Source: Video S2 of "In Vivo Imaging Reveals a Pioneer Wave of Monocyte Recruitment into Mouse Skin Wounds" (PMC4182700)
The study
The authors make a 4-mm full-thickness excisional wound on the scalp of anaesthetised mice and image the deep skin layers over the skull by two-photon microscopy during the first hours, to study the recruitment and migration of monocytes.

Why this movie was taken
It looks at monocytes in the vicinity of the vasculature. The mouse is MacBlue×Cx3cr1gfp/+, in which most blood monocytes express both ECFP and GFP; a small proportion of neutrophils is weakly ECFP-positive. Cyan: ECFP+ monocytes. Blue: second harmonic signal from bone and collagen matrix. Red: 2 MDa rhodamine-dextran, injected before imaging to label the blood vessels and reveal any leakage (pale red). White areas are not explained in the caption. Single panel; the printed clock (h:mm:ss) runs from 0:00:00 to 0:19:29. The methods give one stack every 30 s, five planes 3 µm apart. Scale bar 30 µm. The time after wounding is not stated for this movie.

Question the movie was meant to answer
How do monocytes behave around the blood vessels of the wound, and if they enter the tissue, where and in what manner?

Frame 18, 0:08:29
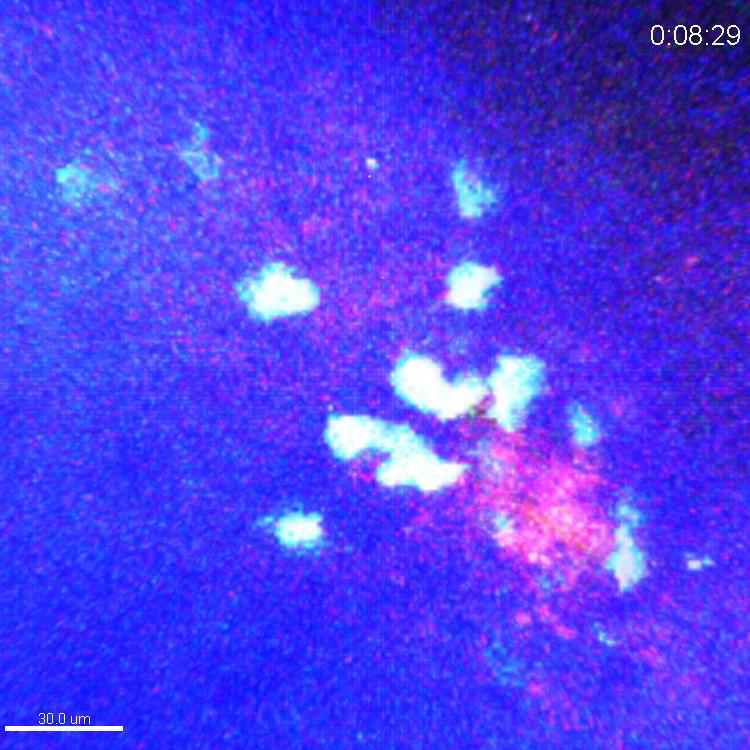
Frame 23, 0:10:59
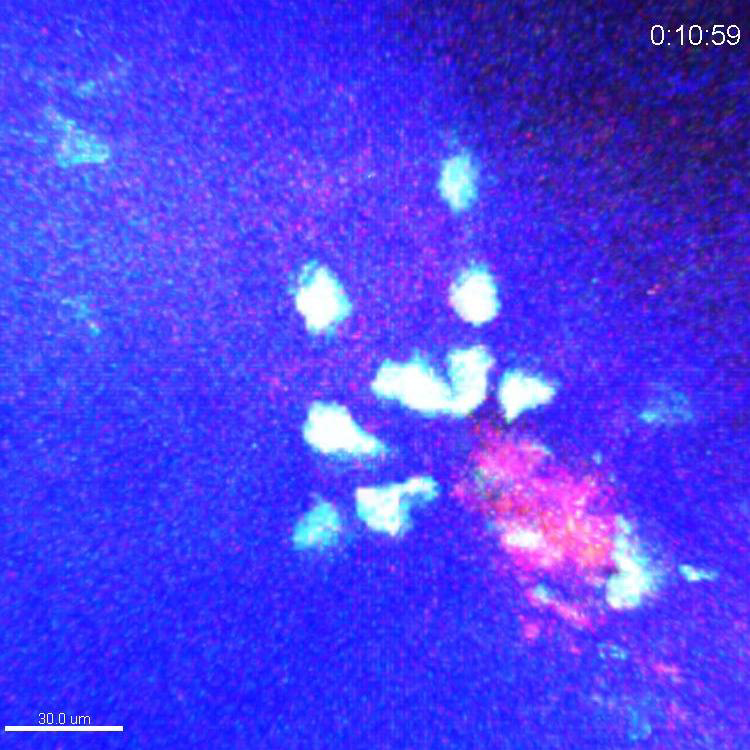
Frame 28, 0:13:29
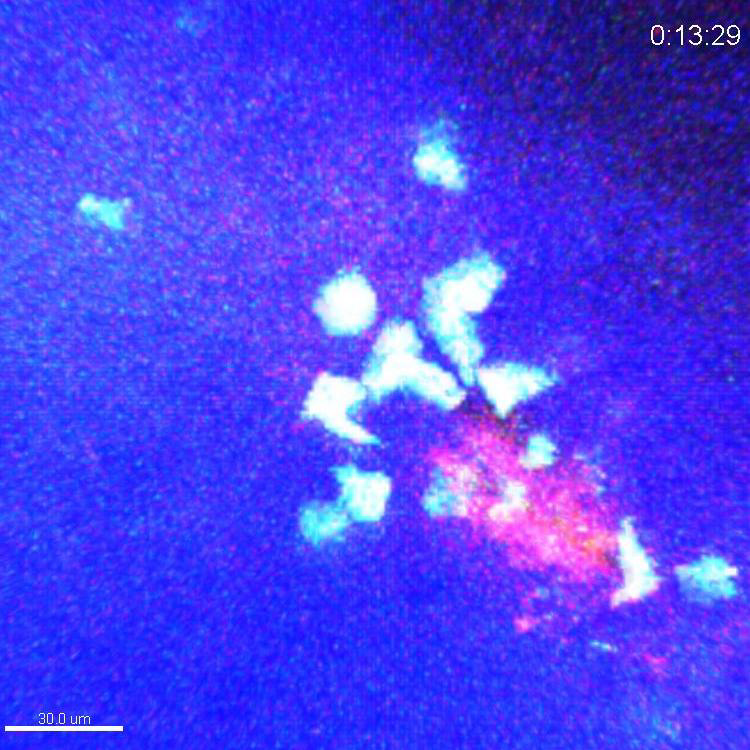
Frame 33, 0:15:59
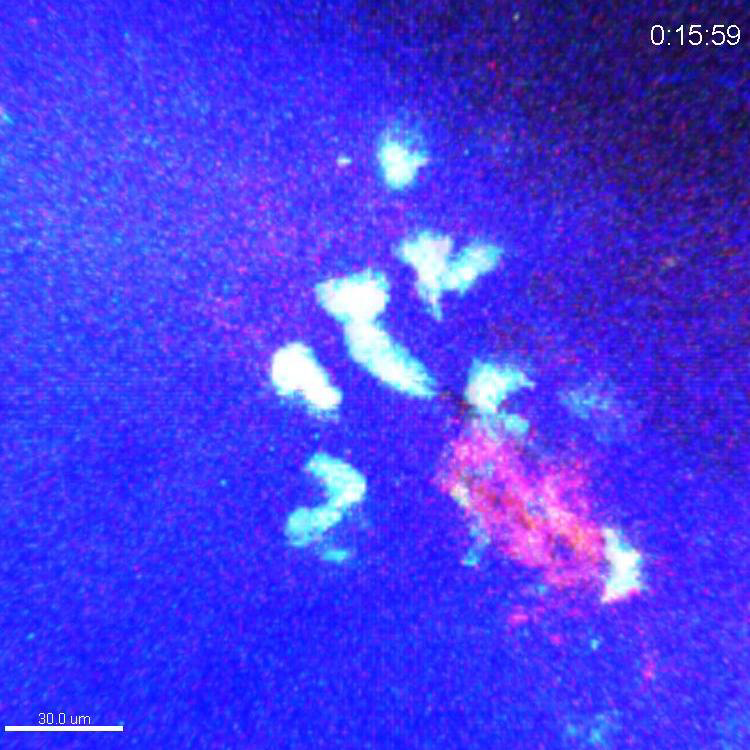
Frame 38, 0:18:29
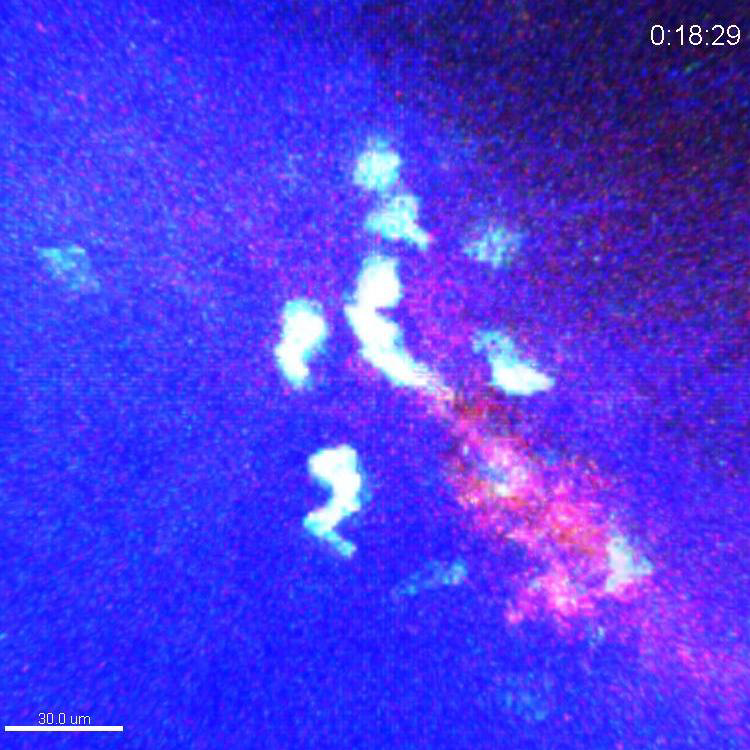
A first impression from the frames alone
Successive ECFP+ cells leave one small site beside pooled dextran, as if through a breach. Seen: from about 0:07:59 several cells have narrow ends at the same tip while their bodies fan outward. A further body comes up there around 0:10:59, and others approach later. Established: 2 MDa dextran hardly crosses an intact wall, and ordinary diapedesis leaks little plasma. Inference: one local rupture or persistent gap releases monocytes in series, giving bulk entry by a bleed rather than scattered single crossings. An endothelial hotspot in an intact venule remains possible.

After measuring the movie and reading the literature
Monocytes fan out beside leaked dye
In one movie of a fresh mouse wound, a small group of immune cells spreads out beside a patch of leaked blood tracer, but only one added cell was seen at the supposed single exit while four crossed the patch edge elsewhere, and the paper already reports that such cells leave at leaks.

What cannot be tested comes first: there is no marker for vessel wall or red cells, and no depth in the released projection, so neither a breach nor a shared exit can be shown. Everything below is one movie and one site.

The first reader saw monocytes leaving one small site at the tip of a dextran patch. The spreading is real. The median distance of ECFP signal from that tip rises from 13 to about 41 µm, and the nearest 8 µm empties. In frames 23-27, 2 of about 5 fan bodies have rear ends within 5 µm of the site, and one draws out a tail 1.5-4 µm wide before letting go. The site was picked by eye from those cells, so this is partly circular. One body is added there around frames 19-24.

Most other counts go against a single exit. A cluster is already beside the bright dextran in the first frame and opens into about four lobes within five minutes, so most of the fan is one group spreading, not a filmed sequence. Four bodies cross the patch outline elsewhere, against one added at the tip. No body was followed from the patch through the tip into the fan. Body axes point to the tip better than chance in 1 of 25 frames, as chance would give, though merged cells weaken that test. Two of three cells away from the tip also brighten during the first seven minutes, so some arrivals may be cells coming into focus. The file's last 40 frames repeat the first 40.

The best reading is a small group crawling actively from a perivascular cluster at the edge of a leaky or bleeding vessel segment, with several exit points (about 55%). The movement is seen; the leak outside a vessel and the torn wall are inferred. Grouped, successive monocyte exit from hot spots is published, as are neutrophil tails held at exit sites.

None of the other three movies carries dextran, and none shows a point-like exit; S1 shows egress from a broad mass.

The central idea is the source paper's own conclusion. Its abstract says monocytes enter through microhemorrhages rather than by transendothelial migration, and Fig. 4d follows four cells of this movie as they fan out. What is left is the held-back tails in two cells, where the paper says no crossing-type shape change was seen. Ordinary crawling can make such tails, so this is a weak lead.

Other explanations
1. One persistent rupture releasing cells in series (the first reader's reading), about 10%. For: 2 of about 5 rear ends near one site, 1 added body, a dark low-SHG notch there from about frame 19. Against: 4 bodies cross elsewhere, 0 passages tracked, axes converge at chance level. The notch may be shadow or a gap in matrix.
2. Shared exit site in a wall that also leaks, with tails held back, about 15%. For: narrow tails within 5 µm of the site for about 2 min in 2 cells; grouped exit and uropod retention are published. Against: no endothelial label, the same 4 exits elsewhere, and narrow trailing ends are ordinary in crawling leukocytes.
3. Projection or focus: cells already in tissue at other depths rise into a 12 µm stack and overlap at the tip, about 20%. For: 2 of 3 distant cells brighten in the first 7 min. Against: outward movement continues after brightness has levelled off.

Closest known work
PMC4182700 (opened): the source and nearest. Same movie, same claim of egress through leaky areas. Left as new: only the idea of one shared point with a sequence, which my counts do not support, and the held-back tails in 2 cells.
PMC4859536 (opened, passages): in cremaster venules more than 90% of neutrophils and about 80% of inflammatory monocytes transmigrate in groups, successively, from platelet-marked hot spots. Same: serial monocyte exit from confined sites. Differs: integrin-dependent passage, not a bleed.
PMC6456621 (opened, passages): hotspots defined by three or more neutrophils exiting at one site, with trailing-edge elongation. Differs: neutrophils and labelled vessels.
PMC13694715 (opened, passages): wild-type neutrophils stay attached to the exit site for about 12 min; stretched uropods in mutants. Resembles the tails here; differs in cell and tissue.
PMC4737874 (not opened, abstract opening at): diapedesis normally without plasma leak.
PMC9672103 (not opened, abstract opening at): mast-cell-linked hotspots.

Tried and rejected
Body-axis convergence on the tip: 1 of 25 frames at p below 0.05, and 0 of 25 for a free crossing point. Merged cells spoil the axes and no visible positive case was passed through the test, so it does not disprove convergence. The rear-edge-by-sector measure is contaminated before frame 18 because the site lies inside the cluster. Automatic tracks swap identity inside the cluster and were used only as rough guides. Lateral drift and repeated frames were checked: no drift, and frames 41-80 are a loop. The dextran patch area flickers strongly (194 µm2 at frame 5, 529 at frame 6, 1,374 at frame 14), so its growth was not read as bleeding. The S1 spread measure was not comparable, since cells overlap and colours mix to white. No systematic count of tails on cells away from the site was made.

